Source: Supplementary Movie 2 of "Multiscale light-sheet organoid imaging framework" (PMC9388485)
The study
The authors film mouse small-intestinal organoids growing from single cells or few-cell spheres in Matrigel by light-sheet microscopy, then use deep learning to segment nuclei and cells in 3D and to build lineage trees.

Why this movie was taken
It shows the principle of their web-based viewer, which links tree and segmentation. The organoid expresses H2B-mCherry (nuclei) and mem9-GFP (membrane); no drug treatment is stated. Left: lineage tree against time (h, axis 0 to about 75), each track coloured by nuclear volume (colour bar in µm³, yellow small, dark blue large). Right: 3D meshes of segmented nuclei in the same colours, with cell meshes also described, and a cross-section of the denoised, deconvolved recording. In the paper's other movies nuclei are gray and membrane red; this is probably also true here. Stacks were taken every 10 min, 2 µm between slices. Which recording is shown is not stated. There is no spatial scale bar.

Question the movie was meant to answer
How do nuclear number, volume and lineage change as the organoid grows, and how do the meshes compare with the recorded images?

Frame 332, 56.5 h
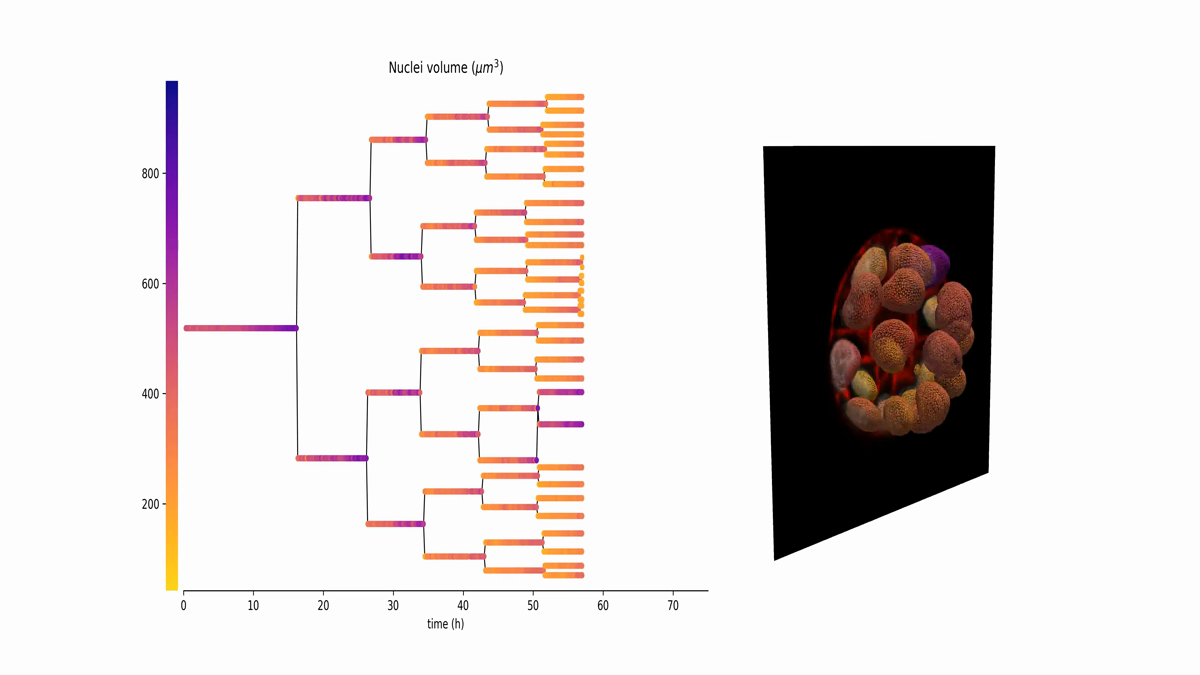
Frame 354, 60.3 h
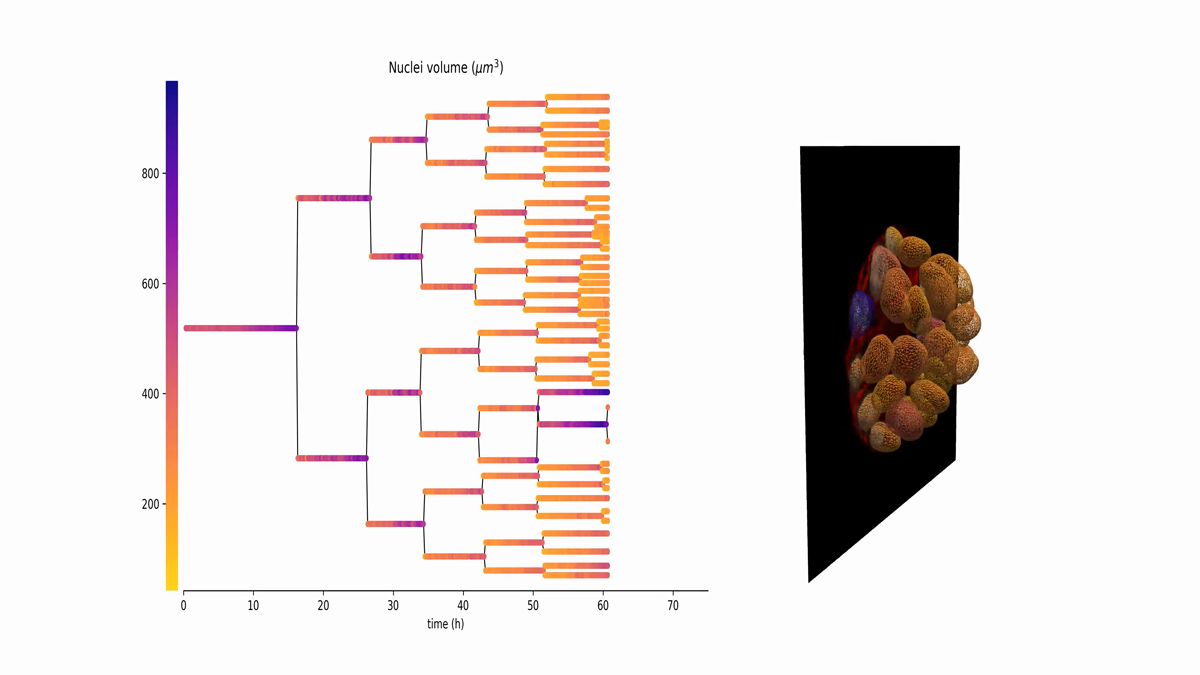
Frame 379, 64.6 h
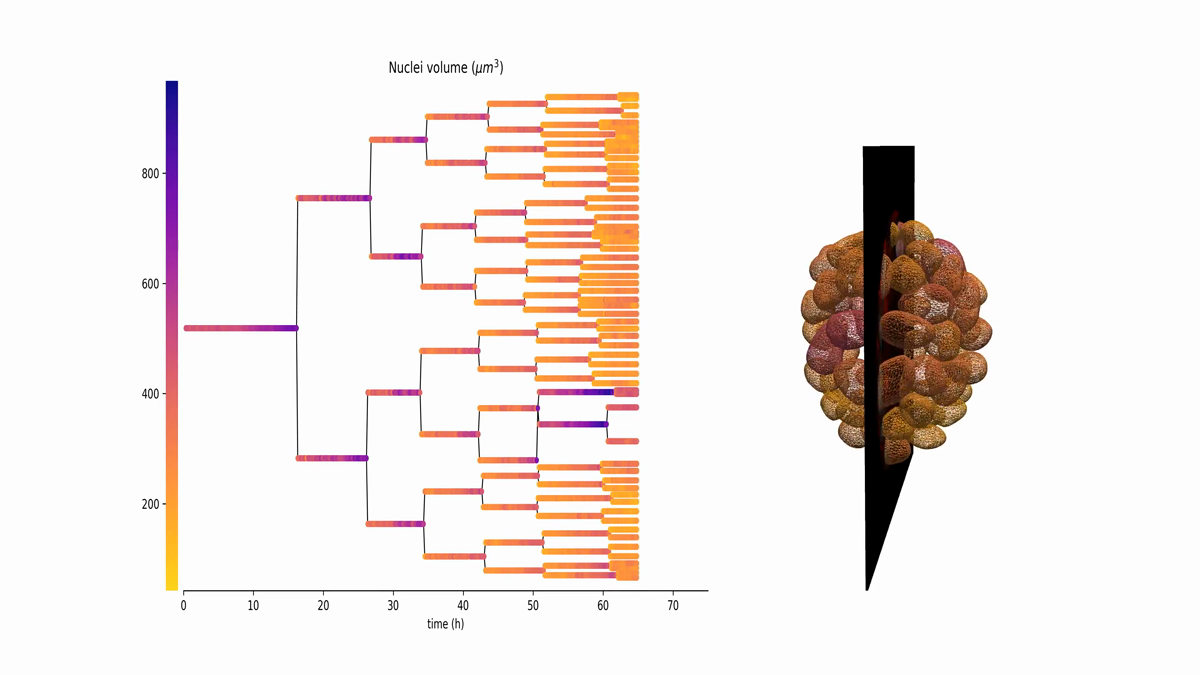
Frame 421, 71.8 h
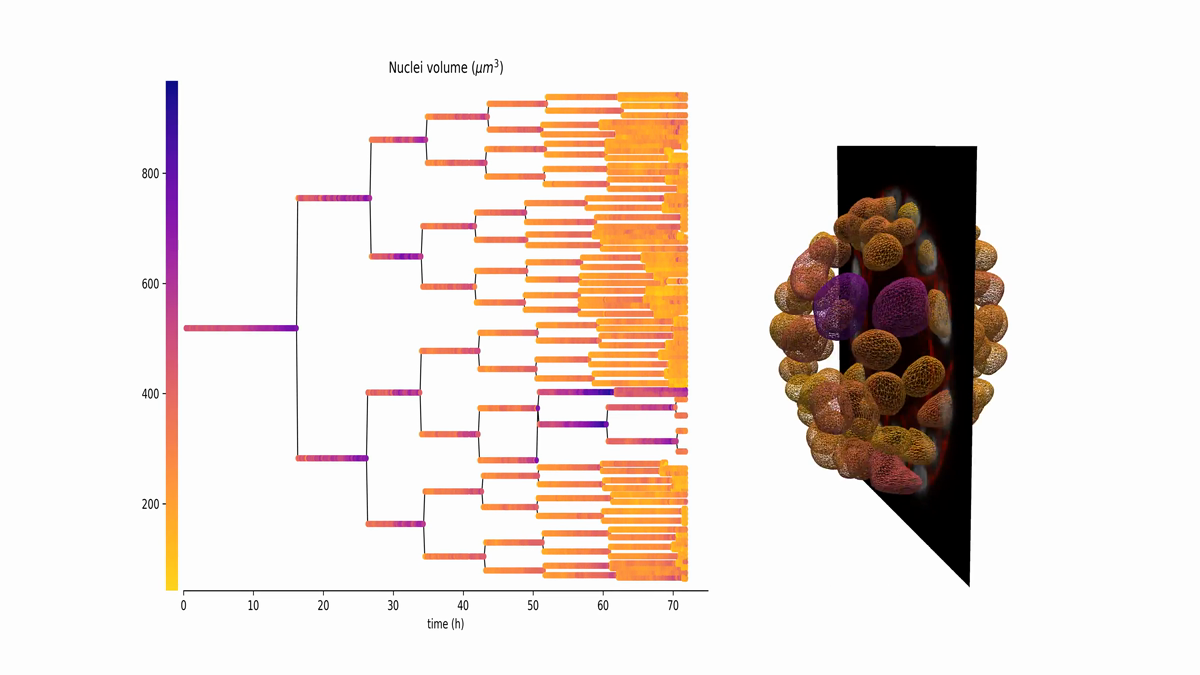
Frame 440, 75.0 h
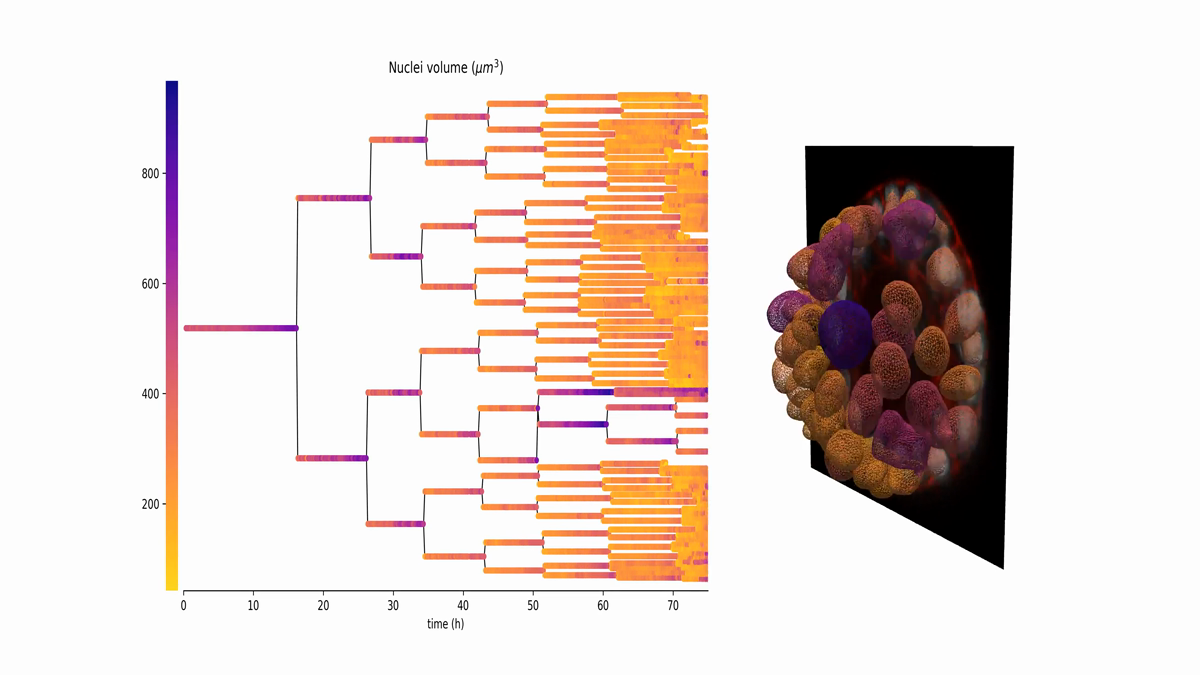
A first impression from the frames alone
Enlarged lineage keeps cycling, but its two branches diverge: one pair divides near 70.5 h while the cousins stay large and undivided. Seen: the two enlarged sisters divide about an hour apart, near 60.5 and 61.5 h. One resulting pair divides again near 70.5 h. The cousins' tracks stay dark and unbranched to 75 h, roughly 13 h after birth, and one nearby rounded nucleus ends at about 800 µm³ or more. Known: tetraploid cells often arrest through p53-linked checkpoints. Inference: this family avoids immediate arrest, and one branch may then slow, arrest in G2 or re-replicate its DNA. Branch divergence after genome doubling could reflect unequal chromosome inheritance. Assigning the largest mesh to this branch relies on colour and position.

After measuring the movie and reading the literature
Doubled cell family splits into two paces
In one mouse gut organoid, two of four cells descended from a failed cell division divided again on schedule while their two cousins did not, and one of those cousins may later have stalled in division and been lost.

What could not be tested comes first: DNA content, chromosome inheritance, checkpoint state and 3D tracking past 75 h. This is one family in one organoid.

A cell failed to finish dividing at about 42 h, and its linked nuclei divided together at about 50.5 h into two large daughters. The source paper shows this event as its example, recording 002. The question was what the family did next.

The observation holds. Daughter B divides at about 60.4 h and A at 61.5 h. Both of B's daughters (2 of 2) divide again near 70.3 h; neither of A's (0 of 2) has divided by 75 h, 13.3 h after birth, while both stay large. Thirty-eight ordinary tracks gave a median cycle of 10.25 h (10-90% 8.5-12.3 h), but at least one ordinary cell also seems undivided for about 15 h, so the delay is long rather than exceptional. Two adjacent large meshes change colour with the two tracks in the clear late frames. The final rise to 800 µm³ is unsafe, because neighbouring meshes fuse then.

The interpretation is only partly supported. The paper's longer tree shows one cousin's track ending near 75 h and the other continuing, very large and undivided, to about 80 h. That meets the first reader's expectation for one cousin and not for the other. Movie 1 appears to hold the same organoid, matched by five division times. There, a large rounded nucleus at 74.33 h is condensed by 74.67 h, a bright figure persists to at least 77 h, and pieces appear by 77.3-79 h. Daughter A had gone from prometaphase to separated chromatin within 20 min. I infer, without proof, that the lost cousin stalled in a late mitosis. Several results weaken this: large bright figures also appear at 68 and 71 h when this family is not dividing, the images are projections every 20 min, and direct cell death would look similar. The apical dot at the end of the lost track is also seen on many ordinary tracks.

G2 arrest or re-replication remains possible for the surviving large cousin. Unequal chromosomes are untested.

In intestinal organoids sisters usually agree and cousins differ more often (97% symmetric sisters; 9% discordant cousins), and the paper already reports that about 46% of merged progeny are extruded. It plots this lineage but, in the passages read, does not discuss the branch difference. The images of Supplementary Figs 7 and 8, which could show other families, were not viewable. This is a new case of a known kind. Following A1 and A2 in the raw stacks from 74 to 80 h with integrated H2B would decide it.

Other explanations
1. G2 arrest or re-replication (first reader): for A1 possible, untested, since volume is not DNA content (0.25); for A2 weakened by the track end and condensed figure.
2. Ordinary slowing or cell-cycle exit, shared by sisters: ordinary cycles spread to over 12 h and at least one ordinary cell seems undivided for 15 h; sister agreement with cousin difference is known. 0.35 as the main cause of the delay.
3. Segmentation or tracking artefact: 0.1 for the missing division (two separate smooth tracks and meshes), 0.4 for the final volume jump, and relevant to the >1000 µm³ values after 75 h.
4. Direct apoptosis of A2 without mitosis: 0.35; a projection cannot exclude it.
5. The condensed figure belongs to another cell: 0.3, because large bright figures not assigned to this family occur at 68 and 71 h.
6. Unequal chromosome inheritance as the root cause: no data; cannot tell.
(Rivals overlap; the numbers do not sum to 1.)

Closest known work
Nearest opened: PMC9388485 (source): the same cells; reports failed cytokinesis, enlarged progeny and frequent loss, and plots this tree. What is left as new is only the timing difference between the two branches and the possible long condensation.
PMC9708068 (opened at selected passages): in intestinal organoid crypts sister outcomes are symmetric in 97% of pairs, and 9% of cousin pairs against 2% of sister pairs have one dividing and one not. Same: sisters agree, cousins differ. Differs: ordinary crypt cells, not cells after failed cytokinesis.
PMC554097 (abstract only): argues mammalian cells lack a checkpoint for tetraploidy or cytokinesis failure; cultured cells.
PMC5287111 (abstract only): extra centrosomes activate p53 and p21-dependent arrest through the PIDDosome; possible mechanism, untested here.
PMC5355243 (abstract only): binucleated human cells divide with missegregation; asbestos-induced.

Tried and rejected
First volume traces used wrong coordinates from rescaled pictures; redone after calibration on the axis ticks. Frame-derived times lag the tree tip by up to about 1.5 h early on, so tree time was used. Automatic mesh-hue segmentation failed in many frames. Automatic cycle detection gave a false 7.8 h division for row 249, which looks unbranched by eye, and a weak 13.7 h one for row 242. Bright area in Movie 1 is not specific: 68 h, 71 h and after 80 h also show large bright figures; persistence at one place is the only distinguishing feature. Tracing A1 and A2 individually through Movie 1 was not possible in the projection.

